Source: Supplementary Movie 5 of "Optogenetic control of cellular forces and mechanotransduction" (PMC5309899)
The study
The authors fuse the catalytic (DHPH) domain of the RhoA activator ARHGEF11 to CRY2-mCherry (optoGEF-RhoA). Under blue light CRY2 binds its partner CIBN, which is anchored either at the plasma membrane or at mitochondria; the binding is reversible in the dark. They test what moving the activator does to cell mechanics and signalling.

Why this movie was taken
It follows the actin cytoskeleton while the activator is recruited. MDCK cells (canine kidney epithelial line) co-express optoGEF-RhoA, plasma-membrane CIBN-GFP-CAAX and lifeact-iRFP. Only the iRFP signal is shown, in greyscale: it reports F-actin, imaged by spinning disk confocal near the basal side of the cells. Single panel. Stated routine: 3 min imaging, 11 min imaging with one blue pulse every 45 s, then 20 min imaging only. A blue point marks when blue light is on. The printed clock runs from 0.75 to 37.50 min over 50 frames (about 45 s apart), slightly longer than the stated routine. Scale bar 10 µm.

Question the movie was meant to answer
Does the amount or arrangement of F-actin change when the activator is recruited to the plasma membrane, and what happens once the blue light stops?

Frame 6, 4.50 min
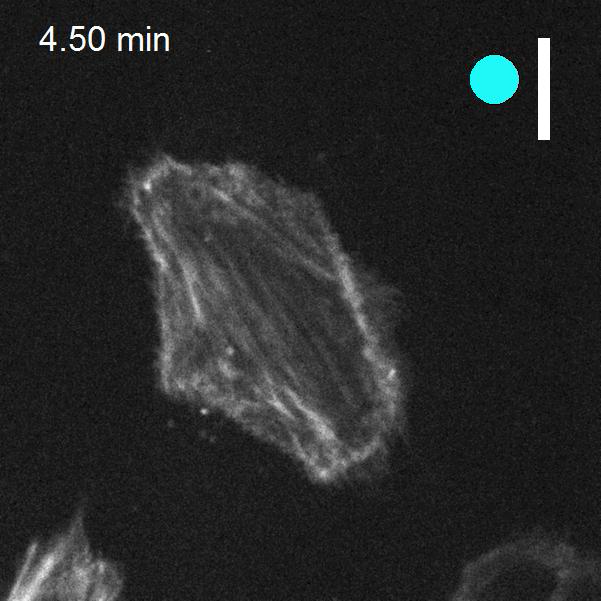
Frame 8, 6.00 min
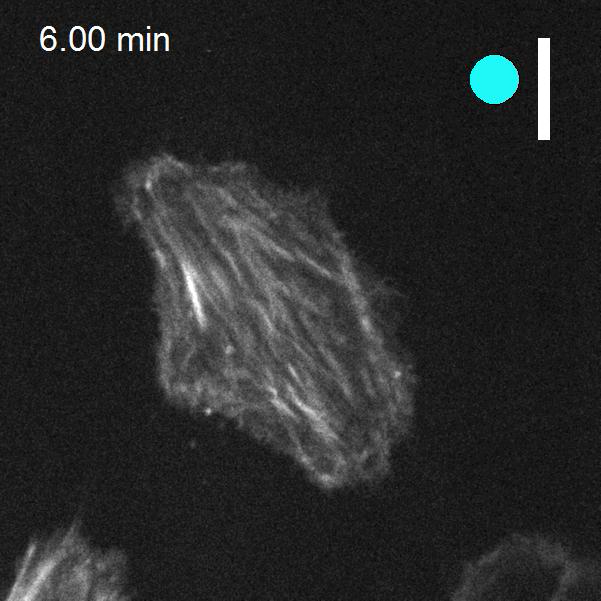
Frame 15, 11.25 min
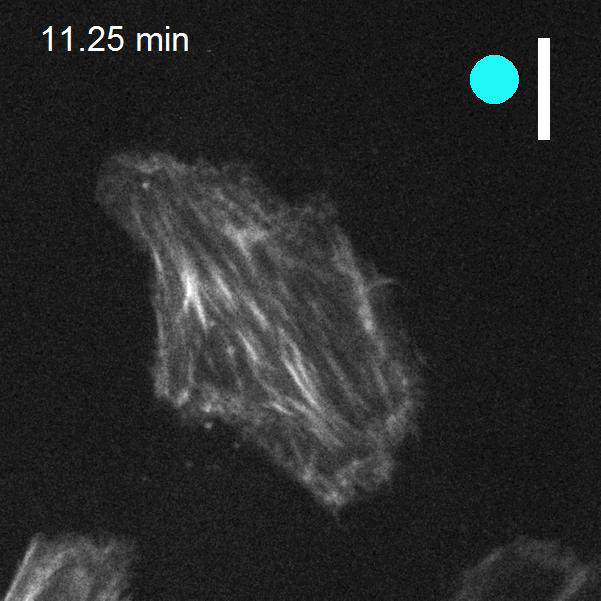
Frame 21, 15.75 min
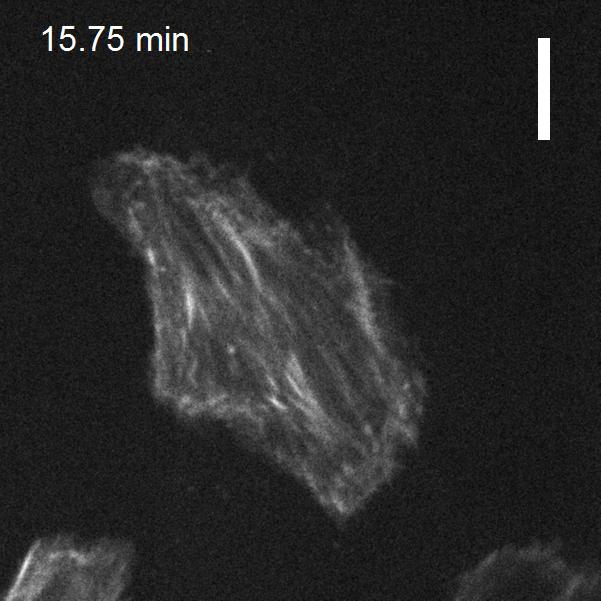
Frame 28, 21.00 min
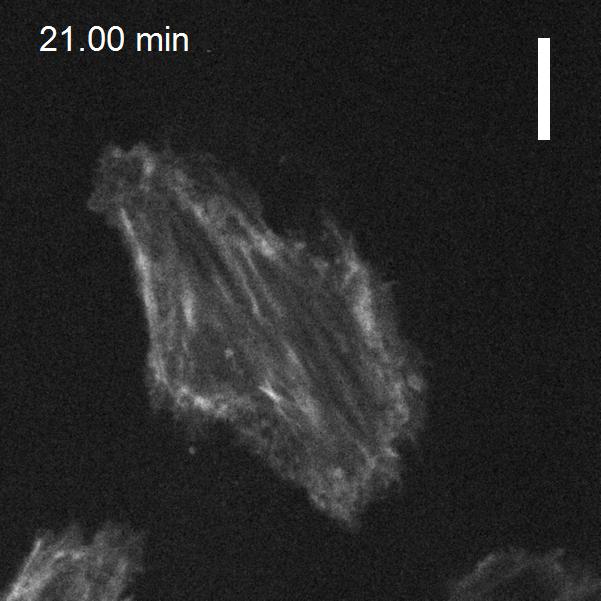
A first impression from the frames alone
The cell elongates along its stress-fibre axis while RhoA activation is reinforcing those fibres, and draws in on one flank. Seen: as fibres along the long axis thicken, the cell pushes out a dim, fibre-poor lobe at one end of that axis and extends the tip at the other, while the upper flank indents. Established: RhoA/ROCK tension along fibres should pull the poles inward. Inference: poles may be firmly anchored while pressure from cortical contraction or formin-driven growth pushes membrane beyond the adhesions, or Rac may be raised locally as compensation. A compact actin spot at the upper left corner stays nearly in place while the lobe grows past it, which fits protrusion beyond a held adhesion rather than movement of the whole corner. Some spreading preceded light, and the mitochondrial-recruitment cell also spread, so only the directional pattern may be specific.

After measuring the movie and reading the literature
Cell spreads instead of shrinking during RhoA activation
While light recruits a contraction-promoting protein to its membrane, one cell of three in view builds stress fibres yet lengthens and spreads instead of shrinking, but it was already lengthening at a similar speed before the light, so only a brief burst of edge advance may be a response to light.

The tests that would decide this are missing: activator level, GTPase sensors, an adhesion marker, and unlit or CRY2-only lifeact cells. All calls are used, so what follows separates what is seen from an untested cause.

SEEN. In one cell of three in the field, stress fibres thicken as light recruits the RhoA activator: core actin rises by about a third within two frames. The cell does not shrink. It lengthens from 38.2 to 41.5 um over the lit period and gains 11% in area. A dim, fibre-poor lobe grows at the upper left, and a bright corner spot stays nearly still early in light while the edge moves about 1.8 um past it. The first reader's picture is real for this cell.

AGAINST a light effect. The cell was already lengthening at 0.30 um/min in the dark, against 0.32 over the lit period. The lower tip was fastest before light. The indentation is late and continues after light. Actin recovers; length does not. What changes at light onset is a five-minute burst: the upper-left pole speeds up two- to fourfold, but so does the lower flank, and the total area rate doubles at only two of three thresholds. Edges facing along the fibres advance faster once light is on, but the correlation with angle is near zero. This is a weak basis for a directional mechanism, and six pre-light frames are few.

OTHER MOVIES. A lifeact cell with the activator sent to mitochondria also lengthens, and widens more, so elongation does not report RhoA activation. In Movie 10, with membrane recruitment, one of about four or five cells grows a ruffled lamella in both lit periods and withdraws it in the dark between. The lamella was present and growing slowly before light, and the withdrawal lagged. A tail elsewhere in that field shortened in the first lit period but not the second.

INFERRED. The nearest paper I opened, PMC12113259, shows that this DHPH domain makes cells protrude at high dose and retract at low dose, through Cdc42 and sequestration of RhoA. The lobe and the Movie 10 lamella may be protruding or mixed responses of that kind. The neighbour here does not settle it: its tip withdrew, having begun before light, while its visible area rose. Ordinary spreading is nearly as likely for the main cell. Pressure past anchored adhesions is untested.

The source paper shows this cell in Fig. 3a but plots central actin only; I found no comment on its elongation in the passages read. What is left as new is small: two cells that look like a published response, of which Movie 10's is the better lead.

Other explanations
(a) Ongoing spreading or migration unrelated to light (about 35%). For: equal pre-light and lit axis rates, lower tip fastest before light, elongation and indentation continue in the dark. Against: onset burst at the upper-left pole; six pre-light frames limit both sides.
(b) First reader's mechanism, anchored poles with pressure or formin growth along the fibres (about 8%). For: spot nearly still in f6-15 while the lobe passes; fibre-aligned edges are faster only once light is on. Against: the spot slid before light and later; rho -0.09; a flank sped up too. No adhesion, pressure or traction data: untested.
(c) Rac raised as compensation, or blue light acting alone (about 7%). Untested: CRY2-only controls are given for RBD and nuclear YAP, not for edges.
(d) Focus, threshold or debris artefact (about 5%). For: core up and rim down in one frame; debris bump on lower flank; speed-up absent in axis length at threshold 8. Against: lower-right cell's signal and sharpness steady (17.9 to 17.5; 1.32 to 1.27), growth over many frames, and the paper's mean of 23 cells has an actin jump in the same direction.

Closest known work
Nearest, opened by passages: PMC12113259 (eLife 2025). Same: ARHGEF11 DHPH domain, with this source paper cited for its CRY2-CIBN use; protrusion (40%), retraction (35%) or mixed (25%) in one cell type, set by basal dose, via Cdc42 plus PH sequestration of RhoA; also HeLa. Differs: local illumination, other cells, dose measured; no fibre-axis link in the passages read. It says earlier RhoA optogenetics always gave retraction. Left as new here: only that 1 lifeact cell and 1 YAP cell in the 2017 MDCK movies look like that protruding or mixed class, unproven.
PMC5477492 (opened by passages): local LARG DH recruitment, stress-fibre contraction, flow and elastic return; no pole extension in passages read.
PMC9989885 (opened by passages): opto-ArhGEF11 in NIH3T3 on disc micropatterns used to avoid shape variability, so spreading is restricted.
PMC10724141 (opened by passages): Arhgef11/12 enriched in protrusions and retractions and recruited by Rac; different constructs.
Listing only, not opened: PMC10647656 (PDZ-RhoGEF to Cdc42/RhoJ), PMC7380942 (RhoA-DIA to Rac1).

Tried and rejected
Corrected on rechecking: my earlier statement that only the upper-left pole sped up was wrong, since the lower flank did too; the area-rate doubling holds at 2 of 3 thresholds; the neighbour cannot be called simply retracting because its visible area rose. First masks and radial profiles clipped the top edge, redone in a check. First spot tracker locked on another feature. Registration of the lower-right cell gave shifts up to 15 px, but that cell changes shape, so stage drift is unmeasured; length, width and area do not depend on it, single-pole and flank rates do. Movie 3 areas jumped when the blue box appeared. Whole-field vinculin lengths merge cells. Movie 10 tail position was clipped by the inset and redone in a check: row 220 to 190 in the first lit period, but 206 to 212 in the second, so that tail does not repeat. The call-36 lamella mask drops very bright pixels, so a dimming cell body can inflate it; the call-34 area, without that step, shows the same rise and fall. The lower cell of the pair showed no light-linked area change (7778, 7964, 8307, 8929 px).

